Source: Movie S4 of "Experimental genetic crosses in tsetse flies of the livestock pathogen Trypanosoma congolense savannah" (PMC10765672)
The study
The authors make red or green fluorescent lines of Trypanosoma congolense savannah (TCS), a single-celled parasite of livestock, infect tsetse flies (Glossina pallidipes) with one red and one green line together, and later dissect the flies to ask whether this parasite mates in its vector.

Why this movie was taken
It is part of a search for the life cycle stages that might take part in mating. The cross is Gam2 RFP (strain Gam2, red fluorescent protein) × 1/148 GFP (strain 1/148, green fluorescent protein), from flies dissected 28 days after infection. The text places these cells among live trypanosomes released from the proboscis (mouthparts). Colour reports which parental line a cell comes from; a cell holding both proteins would look yellow where red and green are merged. The file opens with a title card, and at least one later view shows the red channel alone. Frame interval and scale are not stated.

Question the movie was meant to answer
How do trypanosomes of the two colours behave in relation to each other, and how do they compare in size and shape?

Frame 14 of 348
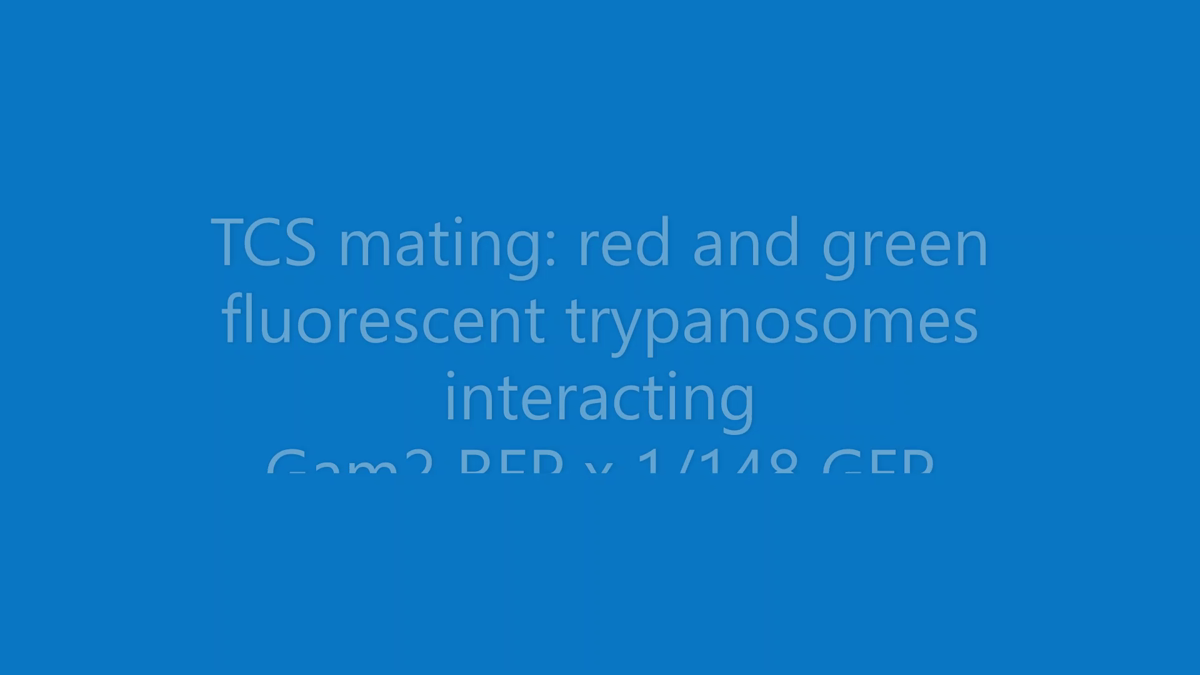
The system is a mixed population of *Trypanosoma congolense* savannah from the tsetse proboscis, where two parental lines, Gam2 RFP and 1/148 GFP, could meet and perhaps mate. Each trypanosome is a single elongated cell that swims by beating one flagellum attached along its body. In the fly, this species is known to establish first in the midgut, then migrate forward to the mouthparts, where epimastigotes attach and multiply and give rise to the infective metacyclics. In the related *T. brucei*, meiosis in the salivary glands yields haploid gametes that intertwine their flagella and fuse; *T. congolense* does not use those glands, so the proboscis is a plausible counterpart.

Because the fluorescent proteins should stay inside each cell, RFP and GFP report parentage, and one cell carrying both would suggest cytoplasmic exchange or hybrid descent. Overlapping or touching cells could mimic that, and contact alone would not prove mating. Size and shape may hint at life cycle stage, but not at ploidy.

No trypanosomes are visible yet: the title card only names the cross and calls the cells "interacting" under the heading "TCS mating". That is the authors' description, which the coming frames must support.

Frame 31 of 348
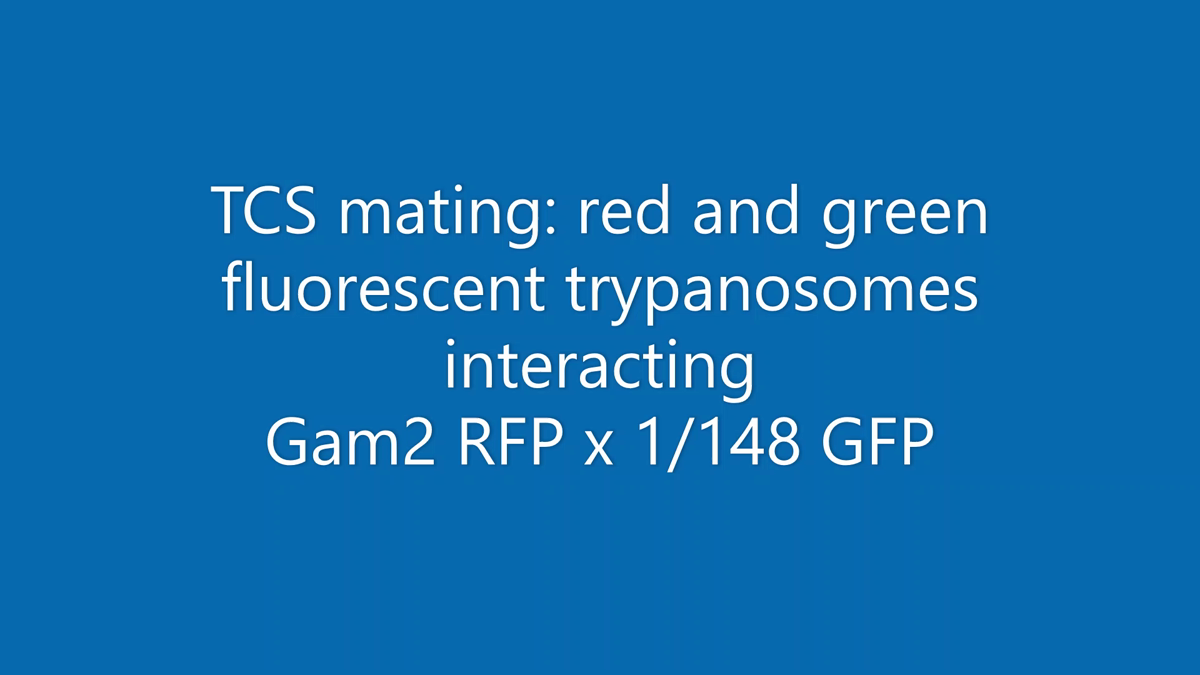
The trypanosomes have still not appeared: the title card only finishes fading in, now showing the full cross, Gam2 RFP × 1/148 GFP. This interval therefore says nothing about how the two lines swim, touch or differ in size and shape, and "mating" and "interacting" remain the authors' labels.

The cross does set what to look for. A chance encounter between two swimming trypanosomes should be brief, with each cell soon moving off on its own. A pairing that matters biologically would probably hold, with the flagella or cell bodies staying together while both cells keep beating. Either line could also pair with itself, but contacts between cells carrying the same marker are ambiguous, because sister cells can stay attached at the end of division; in *T. brucei* the search for mating pairs was limited to mixed-marker clusters for this reason (PMC3928991). An RFP–GFP pair cannot be two fresh daughters of one parental cell, and only such a pair can reveal exchange between the parents.

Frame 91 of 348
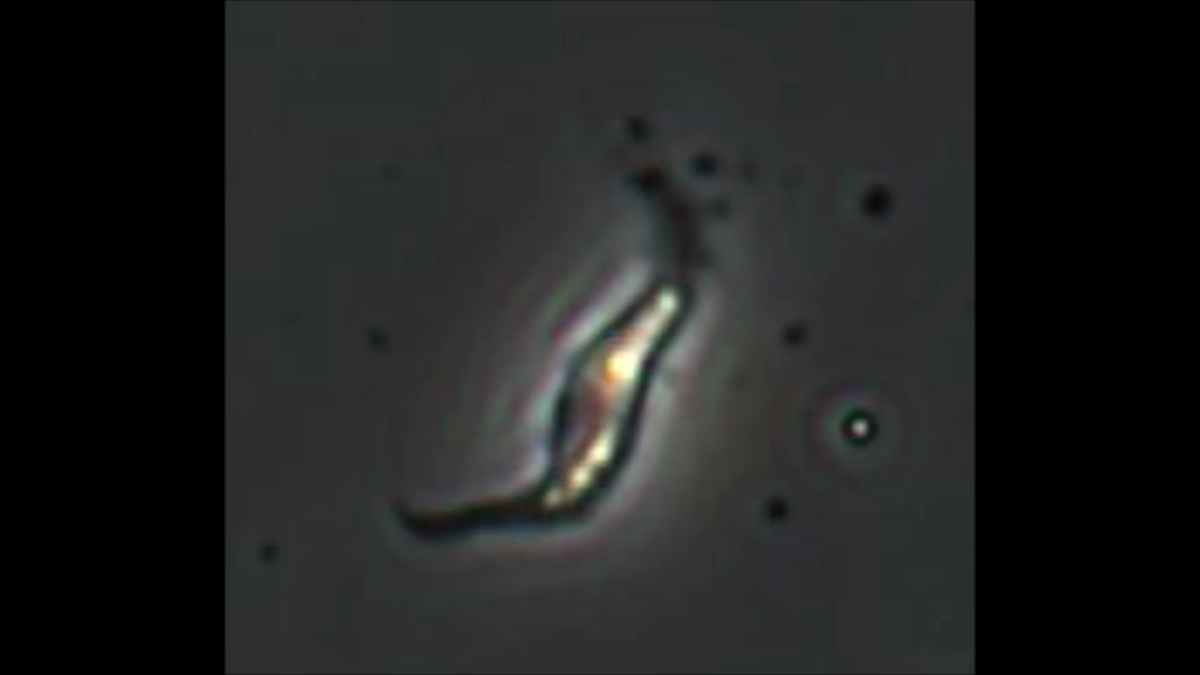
The first trypanosomes appear here, as a compact elongated body that could be two cells lying closely side by side or one broad cell. Two dark margins run along a wide middle section and converge at both ends, one drawn out into a long, slender, bent extension and the other into a blurred one that probably lies out of focus. A tapering cell end or a flagellum could form either extension. Two cells aligned along their lengths would fit the authors' "interacting", but the outlines do not yet separate them.

The bright interior should not be read as RFP and GFP sharing one cytoplasm, because the dark edges and halo show that phase contrast dominates this view and a thick or overlapping body can brighten in the same way. Parentage, relative size and fusion therefore remain open. Bending alone will not settle the number of cells, because a single trypanosome passes waves along its body and its two ends can bend differently; sliding, separation or the two markers would be better evidence.

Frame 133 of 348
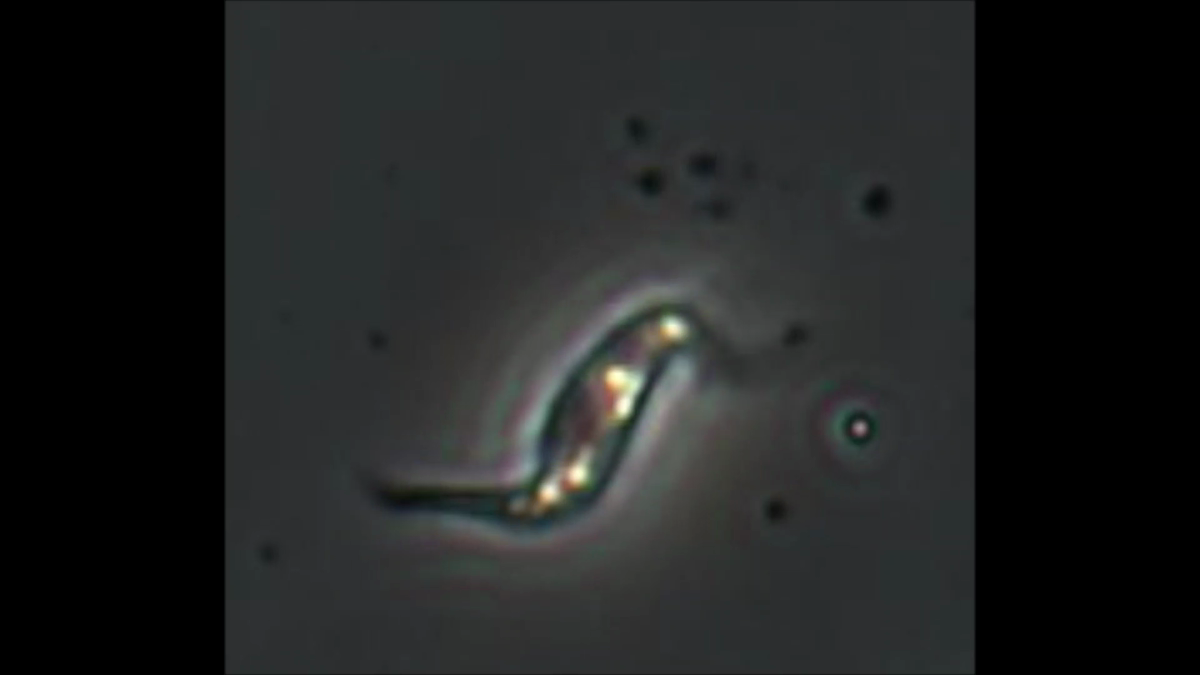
The trypanosome body, or pair, keeps beating without swimming away: its wide middle stays almost in place beside stationary debris while both ends flex. The upper extension moves in and out of focus, then the body curls over at that end and the extension points off to the side. Meanwhile the lower extension changes from hooked to wavy to nearly straight. Flagellar beating probably drives this, and the lack of progress could mean that two cells pull against each other or that the body is stuck to the glass.

The two margins neither slide apart nor separate, so any pairing is outlasting this interval. By the end, the bright interior resolves into separate spots at both ends and the middle, probably as the body rolls or changes focus. They could be refractile granules or fluorescence, so parentage and fusion remain unresolved.

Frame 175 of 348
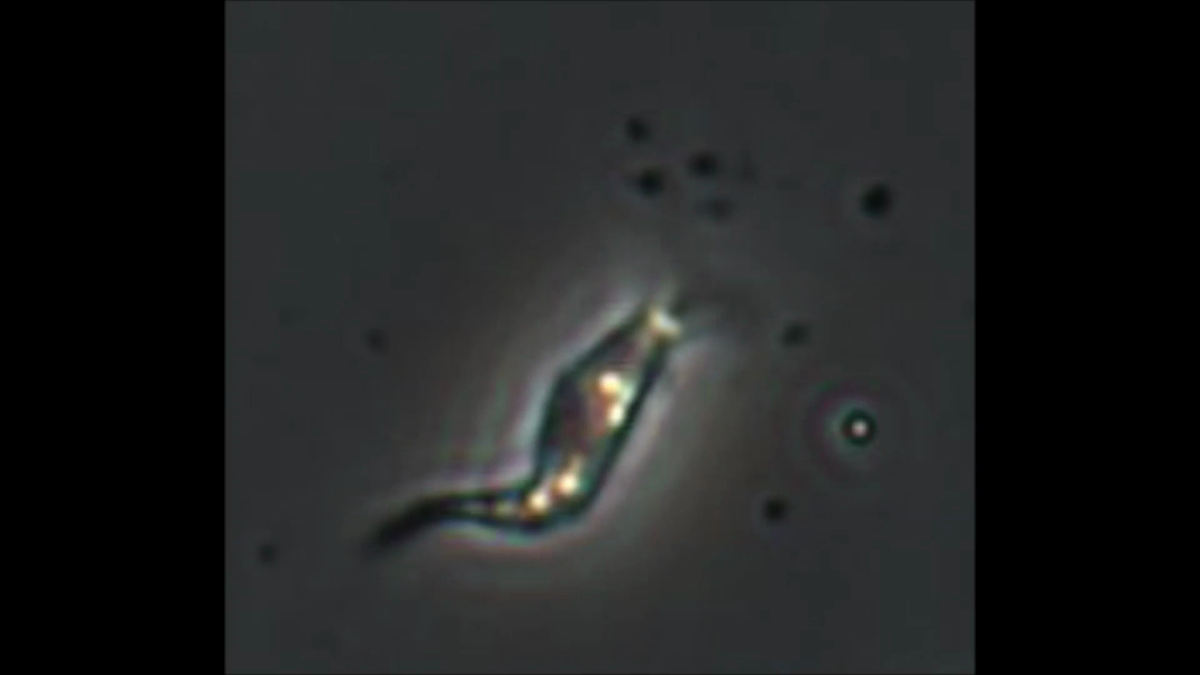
The trypanosome body, or pair, keeps flexing at both ends while its broad middle holds its place. The lower extension goes from nearly straight to hooked, swings the other way, and repeats this reversal before the interval ends, as a beating flagellum would make it do. The upper one briefly appears as a dark, sharply kinked blade before fading again; some of this fading is focus, because the nearby debris blurs too. A single trypanosome has one flagellum but can transmit its beat along the body, so two moving ends fit two joined cells without proving them.

The bright spots keep their order, one at the upper tip, a cluster midway and several near the lower end, but the outermost of the brightest spots move about 6% further apart. That could be a change in body tilt, stretching, or slight sliding between two cells. Such discrete spots are probably refractile granules, such as lipid droplets or acidocalcisomes, since cytosolic RFP or GFP should spread more evenly. One flank turns from smoothly curved to angular, perhaps a second cell's edge or simply a bulging body. No separation or fusion is visible, and parentage remains unresolved.

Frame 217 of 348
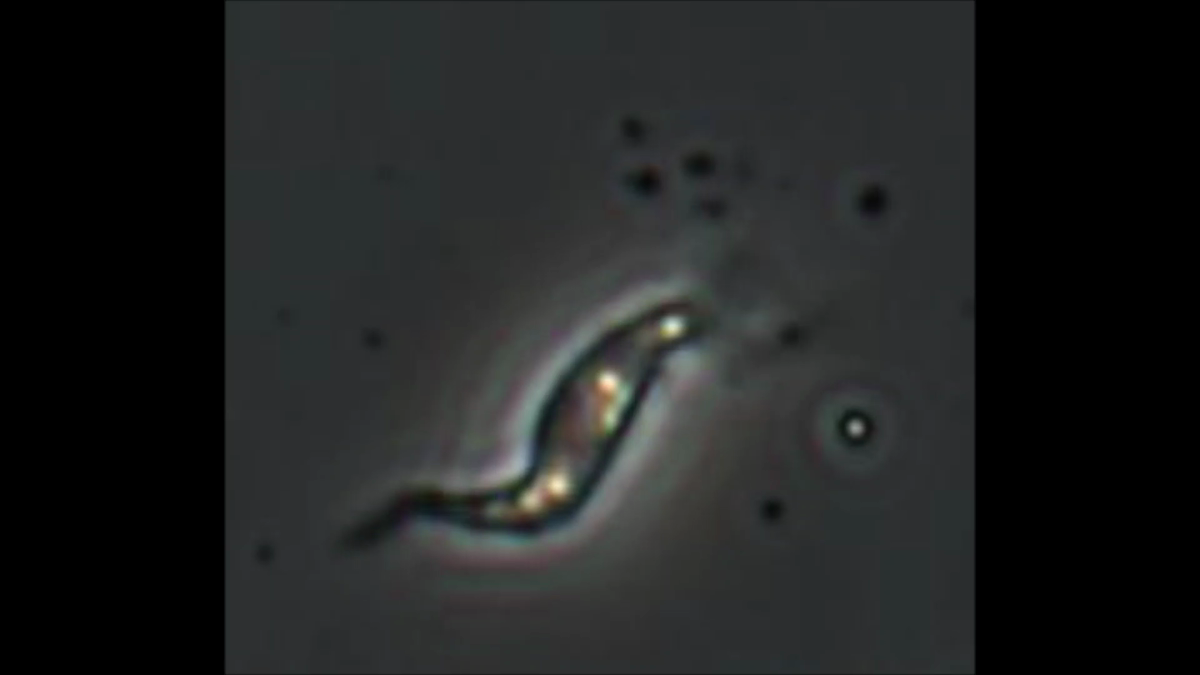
The trypanosome body, or pair, is still beating in place, with most of the movement at its two ends. The lower extension swings back and forth and finishes sharply kinked, while the upper end stays nearly straight for most of the interval and then curls over into a rounded tip. Beyond that tip a faint smear keeps changing shape. Because the nearby debris stays sharp, the smear is probably a flagellum or slender cell end beating out of the focal plane.

The flank that looked angular becomes a smooth curve as the upper end curls. A second cell bending along the first would do this, and so would one flexible body, so the change does not decide between them. The bright granules spread slightly further, by about 3% from end to end and 5% between the middle and lower groups, while the debris keeps its spacing. The middle is therefore held closely, whether as one cell or as two, but a small slide or tilt cannot be excluded. Neither separation nor fusion is visible, and only the fluorescence can settle parentage.

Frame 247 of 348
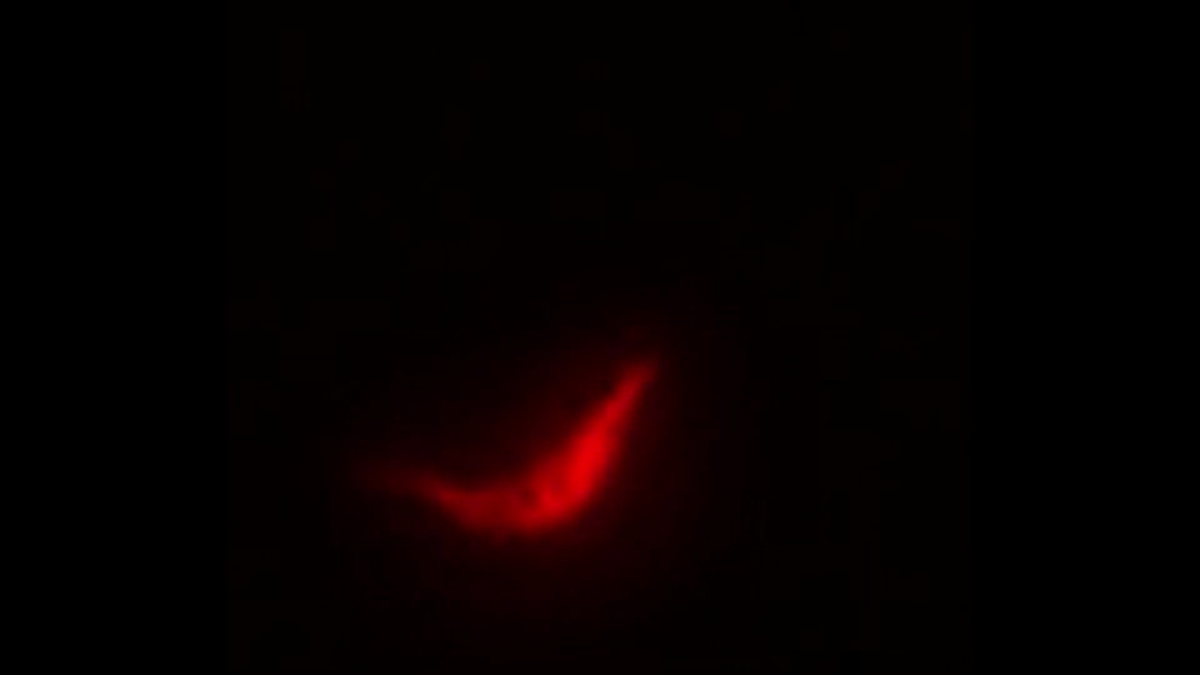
The RFP channel now points to two trypanosomes, because the Gam2 RFP cell accounts for only part of the joined body. Its RFP fills a slender crescent that includes the lower bend, follows one flank and tapers to a point short of the upper tip. The opposite, bulging flank and the upper end show no clear RFP, so they probably belong to a partner lying alongside, whose edge would be the flank that looked angular earlier.

RFP is spread through the crescent, with small dark gaps where organelles probably exclude it, and the bright granules do not stand out. That supports refractile granules and cytosolic RFP. The lower extension is faintly RFP-positive and bends upward, so the RFP cell is still beating.

The sharp RFP limit argues against a freely shared cytoplasm, although the two views may not be simultaneous. The partner's parentage needs the GFP signal; these frames do not show fusion.

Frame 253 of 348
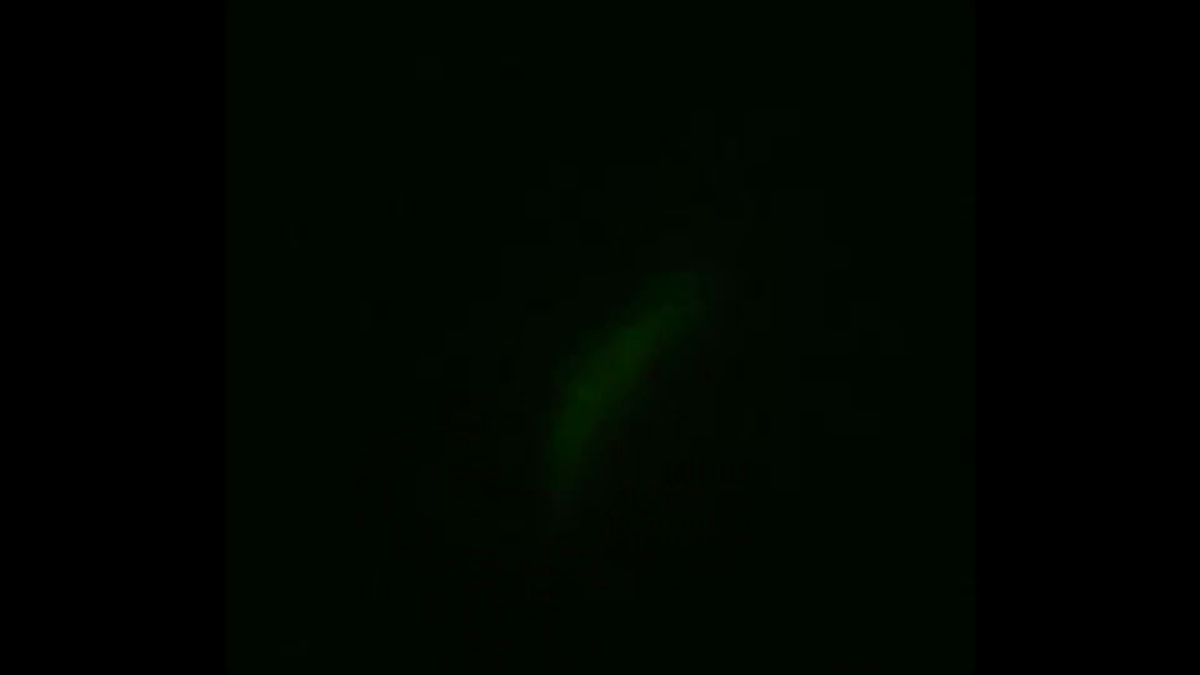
The partner now appears to be a 1/148 GFP trypanosome, so the joined body is probably a contact between the two parental lines. Its GFP fills a slender, gently curved cell along the bulging flank and reaches the upper end, the regions that lacked clear RFP. Its lower end tapers toward the inner side of the Gam2 RFP cell's bend, so the cells seem staggered, overlapping along their middles with each supplying one free end. That would explain the two beating extensions and the broad middle.

No clear GFP follows the RFP-filled lower extension, which fits two separate cytoplasms, although the GFP view is still very dim and weak signal could be missed. The GFP cell looks shorter than the RFP cell, but its faint ends may be hidden. Because the channels appear one after the other and the cells move, exact overlap and any exchange await a merged view; fusion is not shown.

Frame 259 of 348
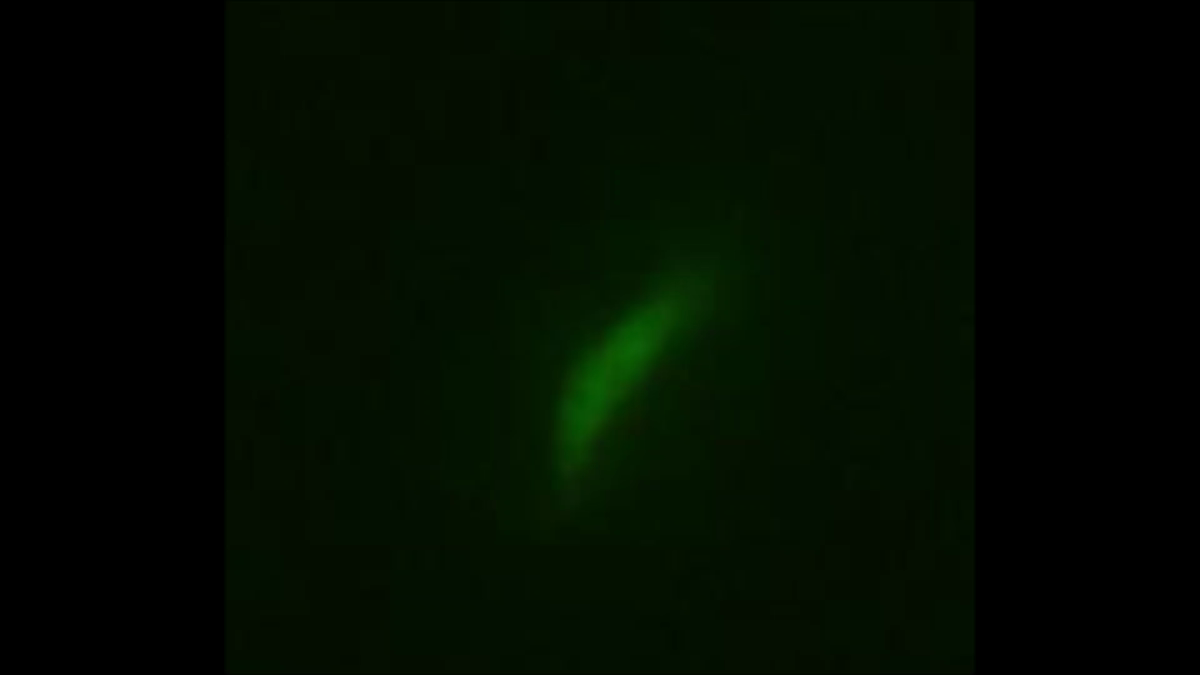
The 1/148 GFP trypanosome now shows its shape more clearly and has kept its place along the bulging flank. The rise in GFP is a change of exposure rather than the cell making more protein, because the background brightens in nearly the same proportion between one image and the next. GFP is strongest through the thick middle and weakens toward both ends, as expected if it fills the cytoplasm of a tapering cell. The outer side is convex and the inner side straighter, perhaps where the cell lies against its Gam2 RFP partner, though bending alone could produce this.

Even with stronger signal, no clear GFP continues around the lower, RFP-filled bend. That strengthens the case for two separate cytoplasms, although a small transfer of protein could go undetected. The GFP cell looks somewhat shorter than its RFP partner but of similar width, so it is not clearly a stouter form; its upper end fades into a blur, probably out of focus, so its full length is uncertain. Neither separation nor fusion is visible.

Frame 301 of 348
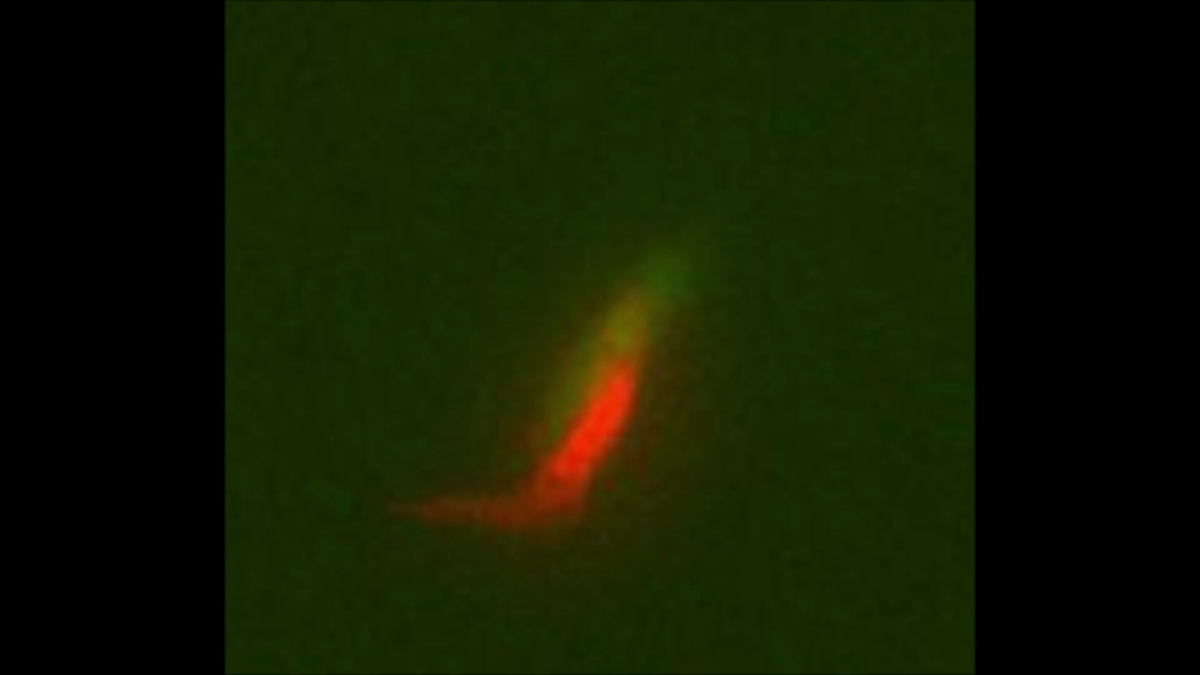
The Gam2 RFP and 1/148 GFP trypanosomes remain joined along their middles, but the Gam2 RFP cell has changed its pose. It was a smooth crescent ending in a point beside the middle of its partner; now it is sharply bent, and a dimmer RFP zone continues about a fifth of a cell length further along the partner. The mixed signal in the upper middle lies there. RFP alone fills the lower extension and GFP alone the upper tip, so the merged view still fits two staggered cells better than one shared cytoplasm.

The dim zone most likely is the RFP cell's tapering end, brought over or under its partner as the cell rolled, bent or slid. It stops short of the GFP tip, whereas protein in a fully fused cell should spread through the whole body, probably within a minute or so. Limited transfer of RFP into the partner could also produce part of it, and blurred RFP glow may add to it.

The lower extension now lies nearly straight beyond its bend and barely moves, while the upper end shifts slightly and becomes sharper. The GFP cell appears slim only where strong RFP masks its weaker signal. The contact holds; fusion is not shown, and mating remains unproven.

